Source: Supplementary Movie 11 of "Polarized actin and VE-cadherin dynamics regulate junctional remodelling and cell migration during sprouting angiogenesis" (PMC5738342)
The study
The authors use cultured human umbilical vein endothelial cells (HUVEC), fibrin-gel sprouting assays and rodent retinas to ask how the actin cytoskeleton and the cell-cell adhesion protein VE-cadherin behave at endothelial junctions, and how this relates to cell shape and migration when cells receive the growth factor VEGF.

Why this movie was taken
To follow actin in living cells before and after VEGF. Confluent HUVEC expressing LifeAct-EGFP (green, labels filamentous actin) were given VEGF (50 ng/ml in the paper) and filmed by spinning disc microscopy. Left panel: before VEGF; right panel: after VEGF. Since the culture is described as confluent, dark areas may be cells with little or no label rather than gaps. Each panel has its own clock (hh:mm): left 00:00 to 01:29, right 00:40 to 26:12 in the first and last usable frames; whether the two clocks share one zero is not stated. Scale bar 30 µm. The video is annotated, and some frames are repeated or faded for presentation.

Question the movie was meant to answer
Do actin organisation, cell edges, cell shape and cell movement differ before and after VEGF, and if so how, where and in which cells?

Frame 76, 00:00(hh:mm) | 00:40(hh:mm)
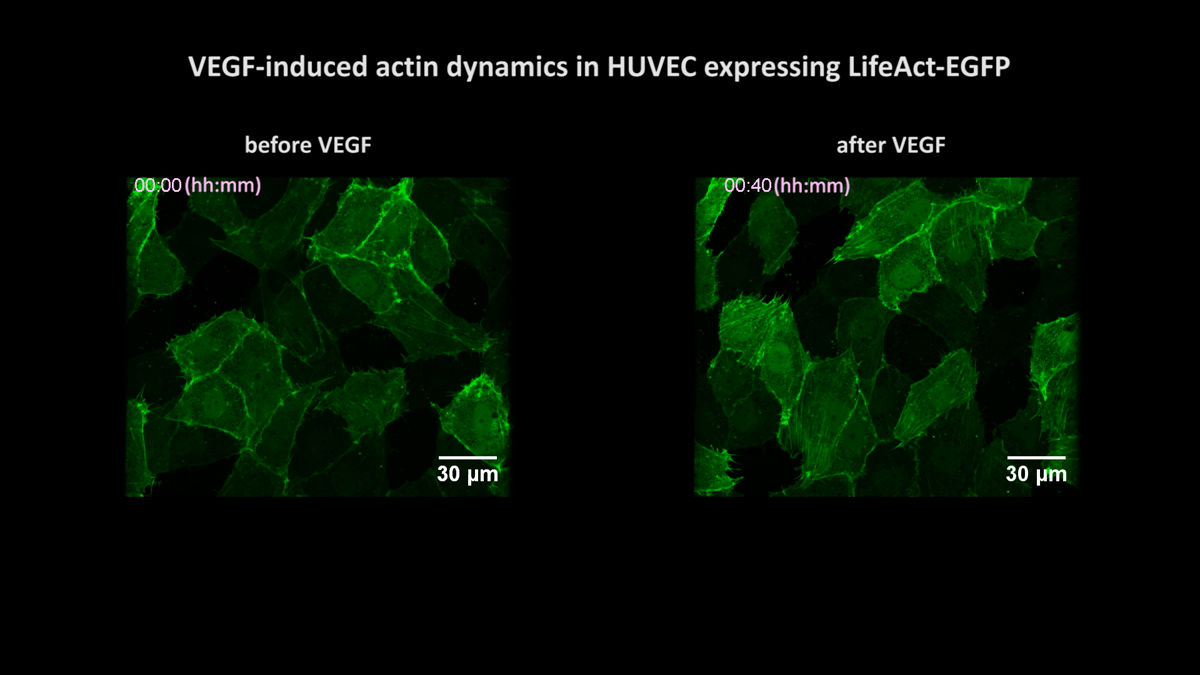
These endothelial cells form the confluent sheet that, in a vessel, lines the lumen. VE-cadherin holds neighbours together and couples through catenins to actin, which supports the junction, pulls on it through myosin, or pushes the membrane outward through Arp2/3-driven branching. In other endothelial work, VEGF acting through VEGFR2 remodels both junctions and actin; the experiment asks whether this changes cell edges, shape and movement. LifeAct-EGFP reports filamentous actin only, and expression is uneven, so the dark areas are probably weakly labelled or unlabelled neighbours.

Before VEGF, the brighter cells are broadly polygonal and concentrate actin in narrow lines along shared borders, as expected of a joined monolayer, although some edges already carry short spikes. At 00:40 in the VEGF panel, several cells hold parallel bundles resembling stress fibres, and some end in comb-like spikes facing dark neighbours, which could be filopodia, retraction fibres or bundles anchored at junctions. The upper group still keeps continuous actin along its contacts, so junctional actin has not been lost wholesale, and a few cells are moderately elongated. Both panels hold an upper group, a lower group and a cell at the lower left corner in similar places, so they may well show one field at two times; the differences would then include ordinary rearrangement in between as well as any effect of VEGF. Protrusion and migration need later frames.

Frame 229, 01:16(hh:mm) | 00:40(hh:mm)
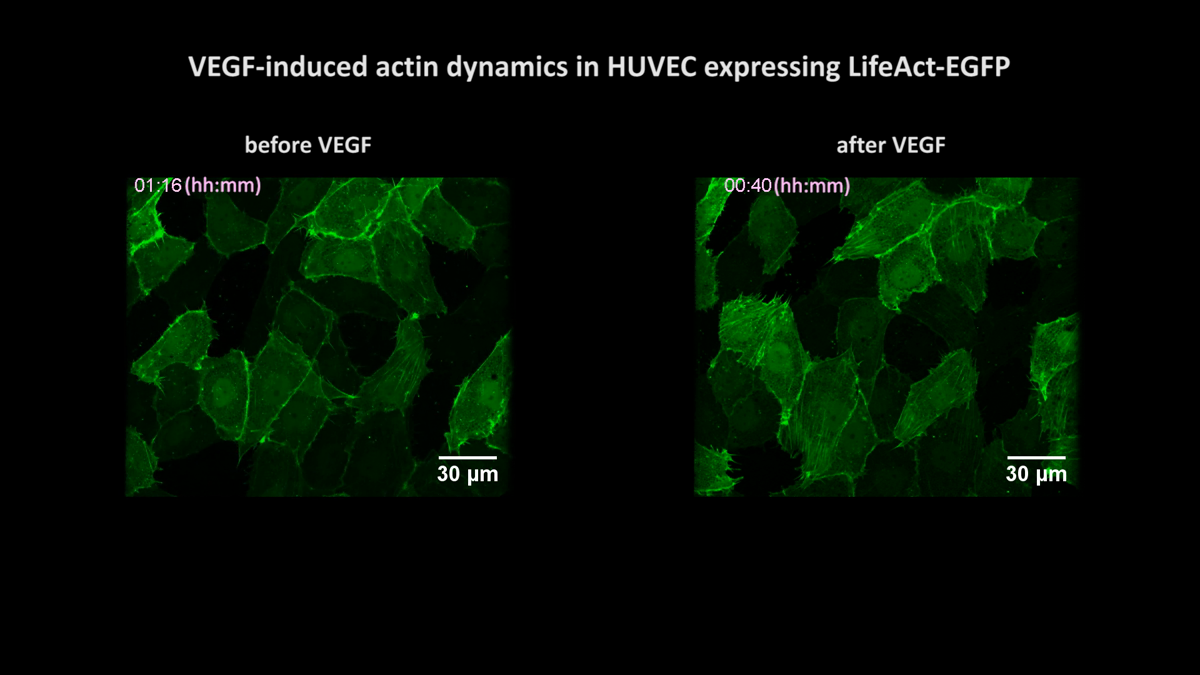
Without VEGF, these endothelial cells are already restless: they change shape and slide past one another while keeping actin along many of their contacts. In the lower group, one cell draws away from its right-hand neighbour between about 00:25 and 00:51, narrowing its contact with the group, yet the two cells beside it keep a continuous actin line that reorients between them. A contact is also built: from about 01:02 the lower group's free edge sends spikes, then a narrow triangular process, out to the tip of a separate cell. Junctional actin is thus being remodelled, probably through VE-cadherin turnover balanced by actomyosin pull and local protrusion, though neither is labelled.

The cell at the right edge goes from rounded to elongated by pushing a spiky, actin-rich front roughly 25–30 µm in 40 minutes, and the separate cell stretches while gaining parallel bundles resembling stress fibres. Spikes, bundles and fast advance are therefore not specific to VEGF, which weakens any contrast drawn from the first images. A VEGF effect would have to appear as a change in extent, persistence or coordination. The VEGF panel is held at 00:40, so it adds no evidence yet.

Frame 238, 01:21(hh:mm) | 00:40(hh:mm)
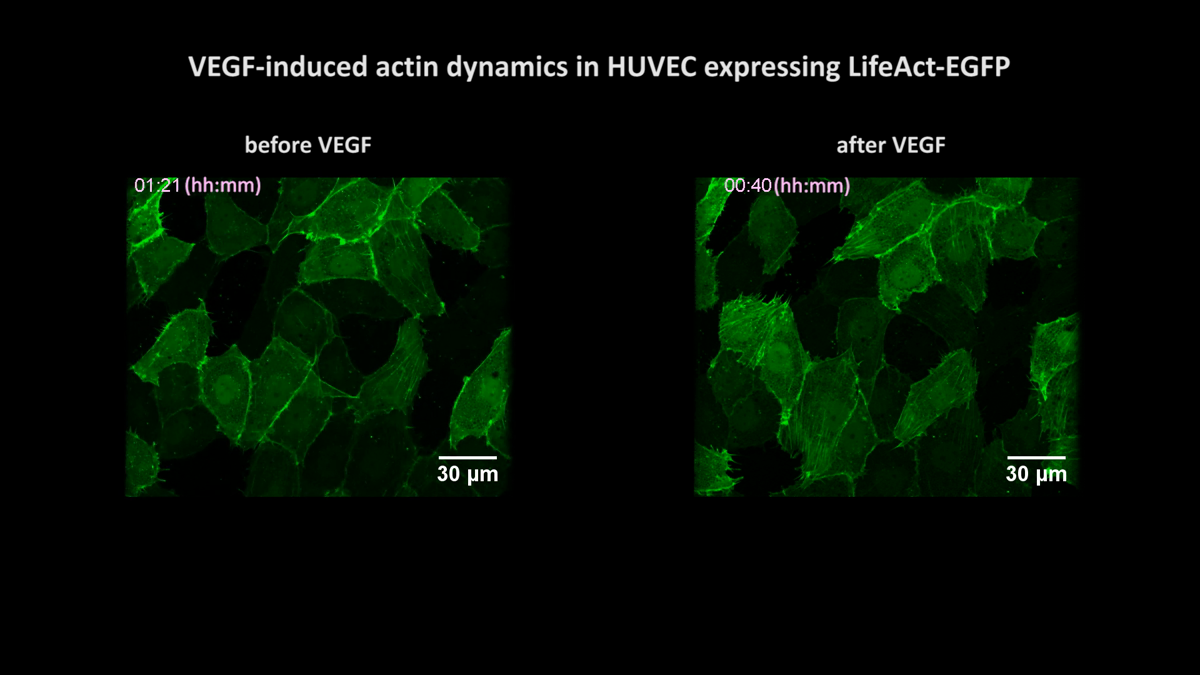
Over these five minutes the untreated monolayer largely holds its arrangement. The paired cells in the lower group keep a continuous actin line along their shared border, as do the upper cells, while the cell with parallel bundles stays stretched. The process that the lower group recently sent out to it thins to narrow actin strands but stays attached, so the new contact survives while its lamella shrinks. The strands could be a young junctional tether under tension or retraction fibres left by the shrinking process; without VE-cadherin labelling the two cannot be told apart.

Turnover is visible mainly at the edges. A bright actin spot where the stretched cell meets the upper group fades without obvious separation, and a pointed tail below the paired cells appears to shorten, probably by local disassembly or retraction. Actin brightness falls and recovers across the whole field, so this is better read as focus or illumination than as a cellular response. The VEGF panel is still held at 00:40.

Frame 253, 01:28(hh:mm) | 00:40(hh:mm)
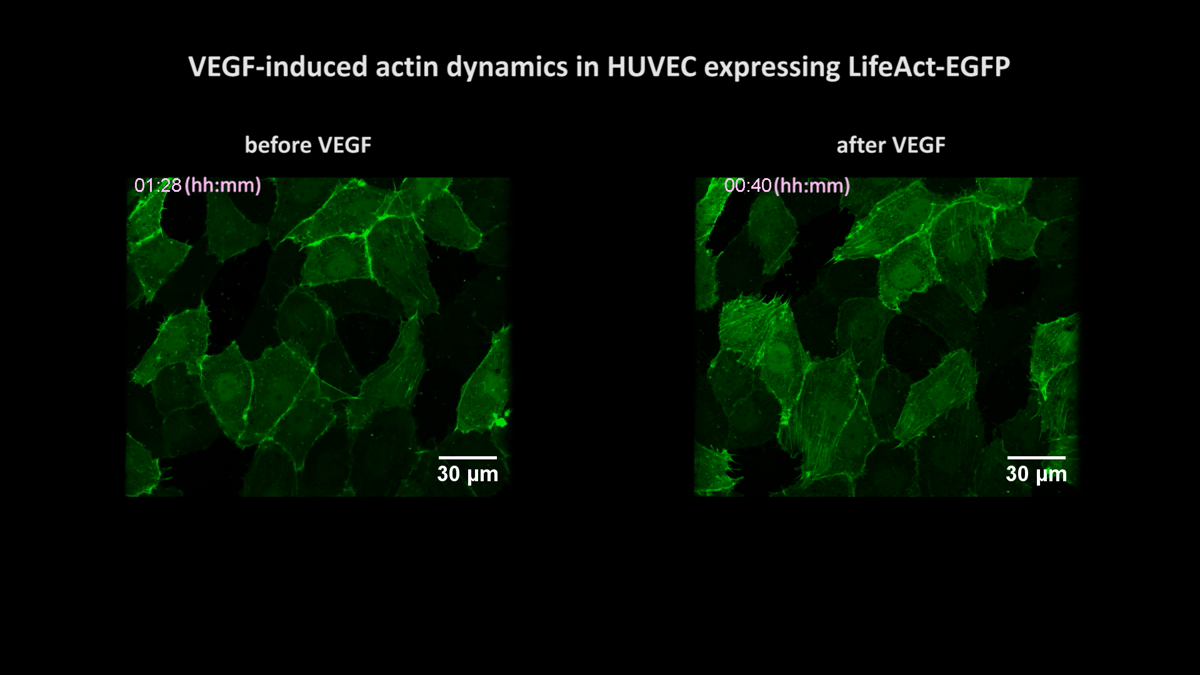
Without VEGF, individual endothelial cells can reorganise their cortex within minutes while their neighbours stay joined. The clearest change is in the elongated cell at the right edge: from about 01:25 it builds a cluster of rounded, actin-rich knobs low on its outer side, which enlarge and persist to 01:28. The same cell made similar clusters near this place at about 00:18–00:24 and around 00:52, so this looks like recurrent local protrusion rather than a new event. Compact, Arp2/3-driven ruffles fit the strong actin signal; blebs, in which pressure pushes out membrane before actin reassembles, remain possible, and membrane and myosin labels would be needed to decide.

At the free left end of the upper group, a thin curved extension gives way to a compact actin-rich edge by 01:25, then to a straighter, pointed tip, probably local retraction followed by renewed protrusion. Behind it, actin along the shared borders stays continuous, as does the line between the paired lower cells, and the thin strand to the stretched cell still holds. Edge activity therefore does not require loss of junctional actin. The VEGF panel remains held at 00:40.

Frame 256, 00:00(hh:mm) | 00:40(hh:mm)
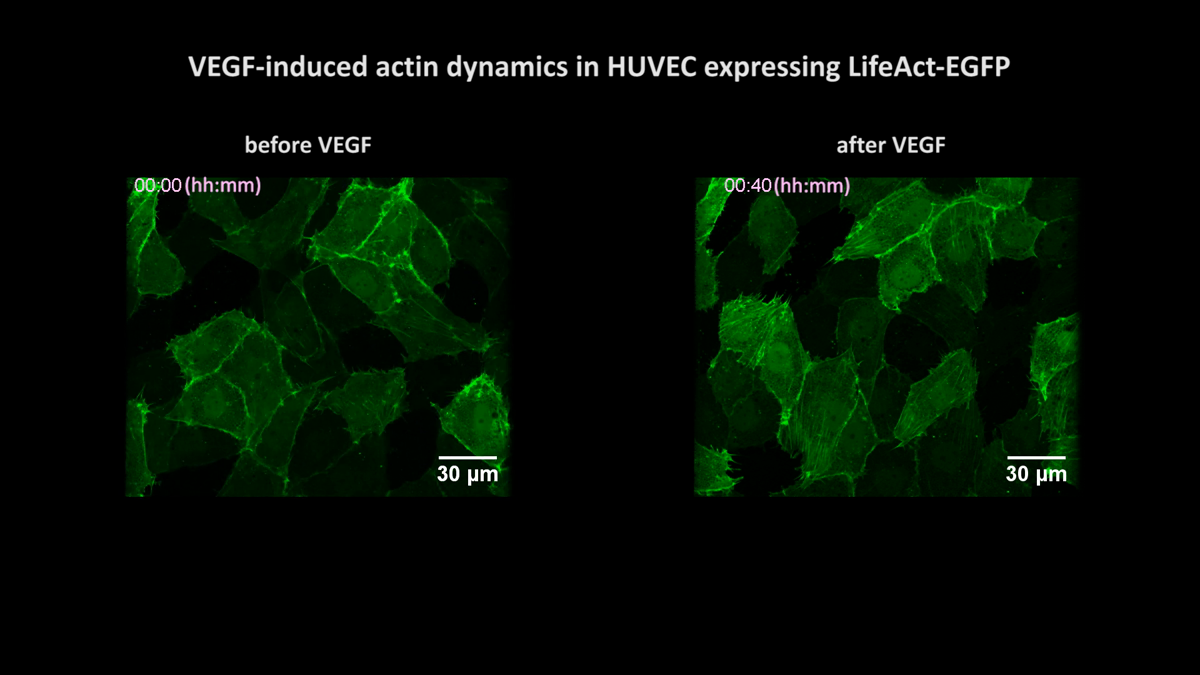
The untreated cells have not reverted: their clock restarts at 00:00, so this is a replay, and it shows the net change over about 1.5 hours. Lower-group cells begin in broad contact, but by 01:28 the leftmost one touches its neighbour only narrowly. The compact cell beside them becomes stretched up to the upper group, and the right-edge cell loses its rounded, actin-rich rim and elongates. Baseline contact exchange and shape change are therefore substantial, probably through junction turnover, protrusion and contraction.

The 00:40 VEGF image closely resembles this field at 01:28, with counterparts of the pointed upper group, the stretched cell and the spiky corner cell, so the VEGF clock was started afresh and individual cells can be compared. After VEGF, the leftmost lower cell and the right-hand member of the pair carry parallel bundles that were sparse at 01:28, and the stretched cell no longer reaches the upper group. Actin is thus rebundled in particular cells rather than across the sheet. The elapsed time between the two images is not stated, and the VEGF panel is still held, so ongoing drift could also contribute.

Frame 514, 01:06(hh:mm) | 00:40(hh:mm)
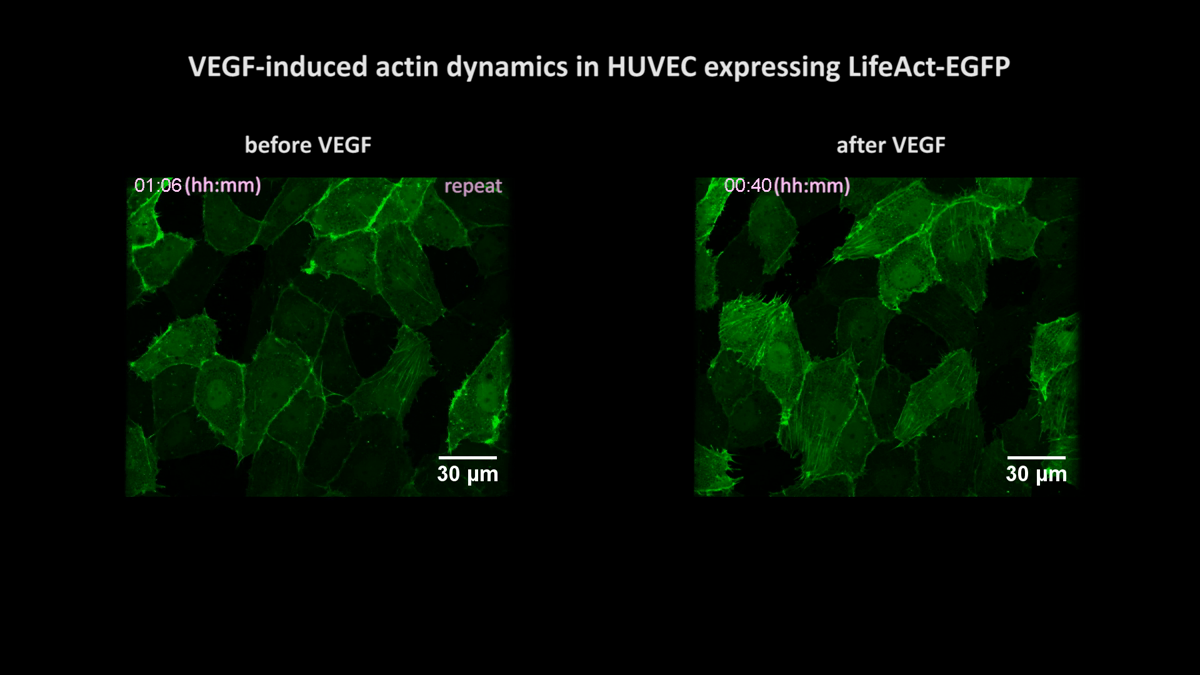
Without VEGF, these endothelial cells make small, brief actin-rich protrusions at their edges while the junctions around them hold. Between 01:04 and 01:05, at the two arrowed sites, a small actin patch appears where the oval lower-group cell meets its right-hand neighbour, and another bulges from the left side of the right-edge cell. By 01:06 the junctional patch is less distinct, yet the shared actin line remains.

The size, site and minute-scale timing fit junction-associated intermittent lamellipodia. In other endothelial work, these Arp2/3-driven protrusions measure 1–5 µm, run their course in about 5 minutes, form where VE-cadherin is locally sparse, overlap the neighbour and seed new adhesion (PMC7815704). Here that mechanism is inferred; a short-lived ruffle is also possible. At the upper group's free left tip, a brighter actin cluster also builds by 01:06.

The right-edge cell already carries bright lower patches at 01:06, in keeping with repeated ruffling there. The VEGF panel is still held.

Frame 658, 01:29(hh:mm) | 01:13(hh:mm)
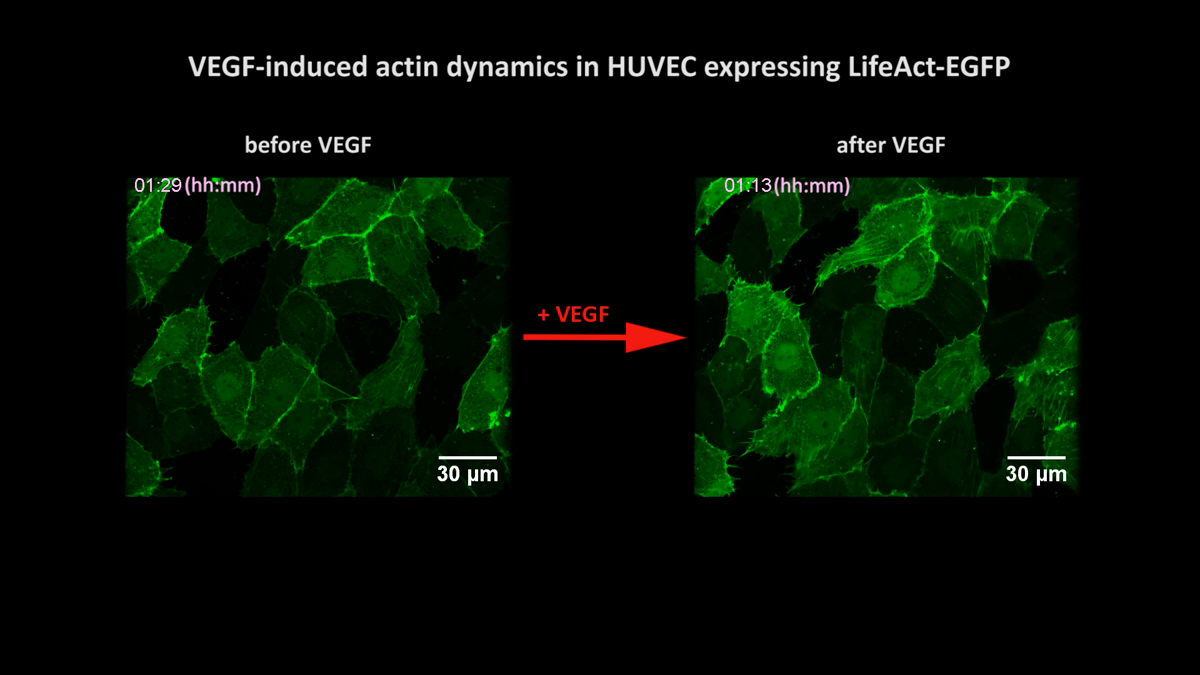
With VEGF present, these endothelial cells are reorganising actin across their cell bodies as well as their edges, and several change shape within 33 minutes. From 00:40 to 01:13, the comb-edged cell loses most of its parallel bundles but keeps short peripheral spikes. Its right-hand neighbour withdraws its narrow tail and becomes compact, with a bright, jagged lower rim. The cell below also loses bundles and pushes a broad, spiky front leftward. In the upper group, by contrast, the left-hand cell spreads into a fan of parallel bundles.

Bundled and cortical actin are therefore being exchanged cell by cell, probably through Rho–myosin contraction in some regions and Rac–Arp2/3 protrusion in others, downstream of VEGFR2. Bright shared borders persist between several cells, so shape change does not require complete junction loss. Compared over equal half-hour spans, the untreated field rearranged at least as much, and its right-edge cell also advanced a broad, spiky front. Faster remodelling therefore does not mark out the VEGF response at this stage; where bundles and fronts form, and how long they last, may do so.

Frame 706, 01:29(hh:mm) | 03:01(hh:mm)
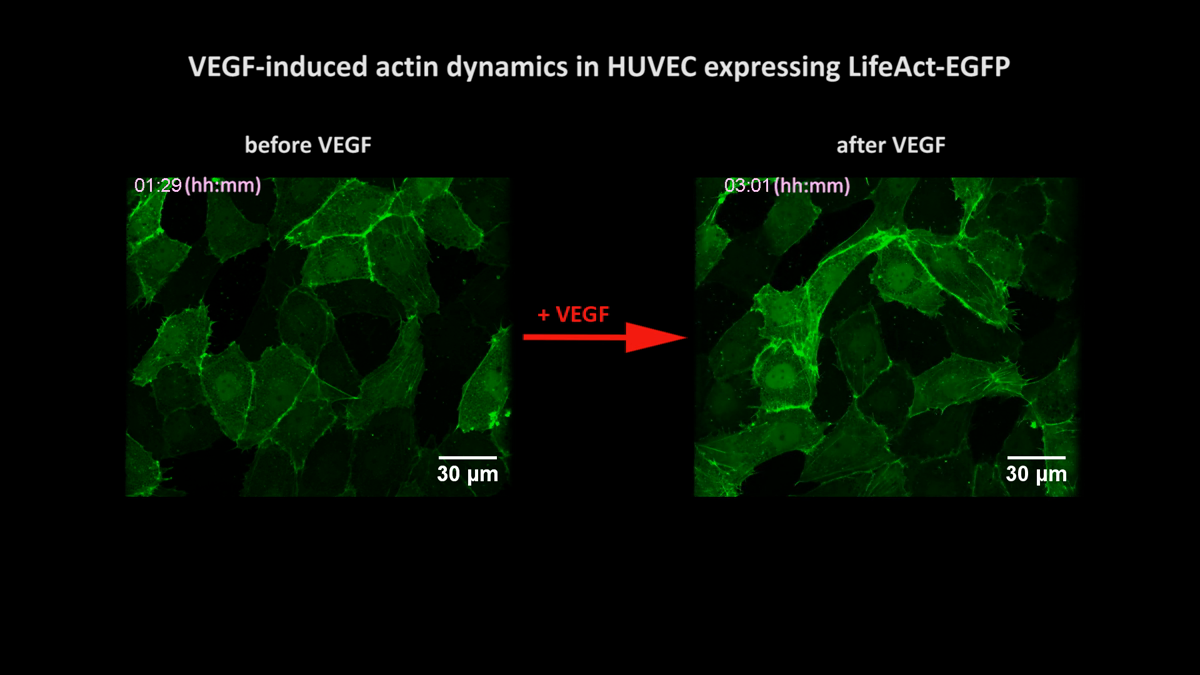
With VEGF, some endothelial cells are now polarising and migrating while still attached to neighbours. The upper group's fan-shaped cell keeps advancing: it meets the comb-edged cell by 01:47, then stretches into a long band whose front slides down beside the compact cell, roughly 40 µm in all. Its rear stays joined to the group at a bright actin node, and bundles align along its length, as expected if Rac–Arp2/3 protrusion at the front works against actomyosin tension anchored at junctions.

Contacts are rebuilt as this happens. The compact cell's jagged lower rim becomes a straight actin line against the cell below by about 02:07, and the upper group's oval cell and its right-hand neighbour share a long, bright border as that neighbour elongates. These lines probably mark tensed VE-cadherin junctions, though only actin is labelled.

Elongation is uneven, as the compact cell stays short. The untreated record stops at 01:29, so the later changes lack a time-matched control.

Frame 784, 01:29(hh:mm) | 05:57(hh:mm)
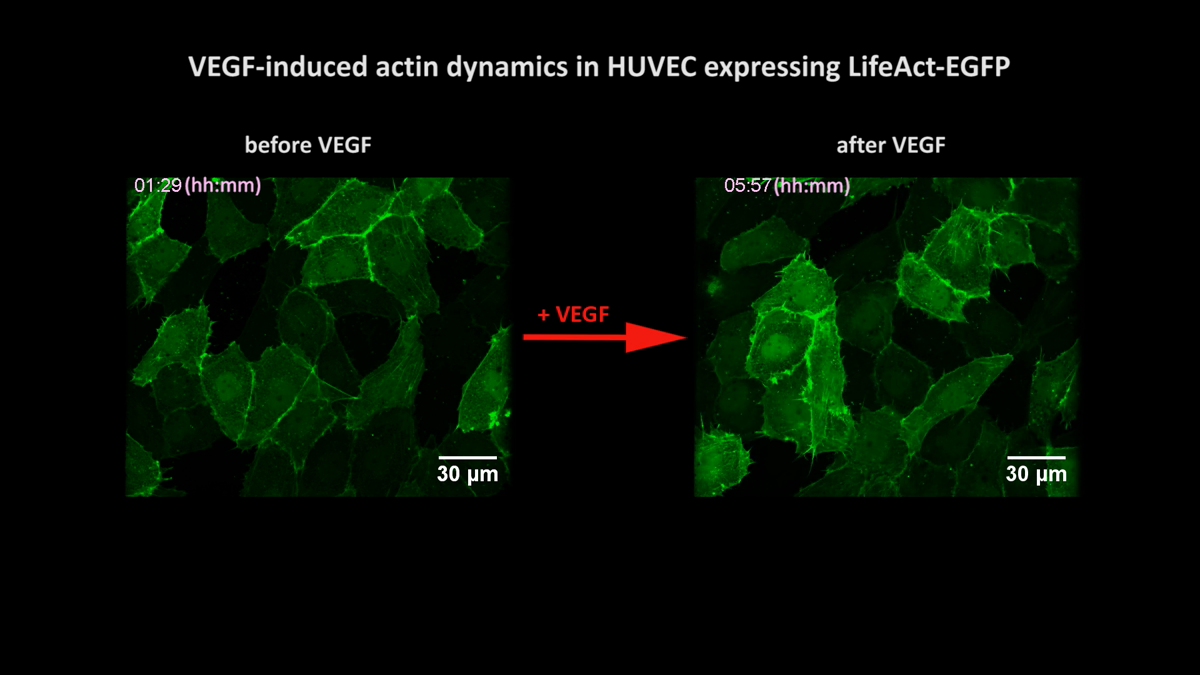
With VEGF, the migrating endothelial cell completes a change of neighbours: its front joins the left group, then its rear lets go of the upper group. The bright actin node still holds at 03:28, thins to a pointed tail by 04:02, and a gap has opened by 04:29. The tail recoils little at first, roughly 10 µm in the next hour, but by 05:57 the rear is blunt and lies about 35 µm from where it let go, probably through junction disengagement followed by actomyosin contraction. Meanwhile the cell's narrow front passes the compact cell and reaches over or under the cell below, and a continuous actin border forms with the compact cell, so contact is rebuilt on one side as it is lost on the other.

Elongation proves reversible. The upper pair's long border shortens and rotates as the right-hand cell becomes compact and spiky, while the cell to the lower right tapers into a spindle. The compact cell's straight lower border turns serrated, suggesting that tension and protrusion are rebalanced locally. VEGF-treated cells thus vary their shape individually rather than all staying elongated; the missing time-matched control still limits attribution to VEGF.

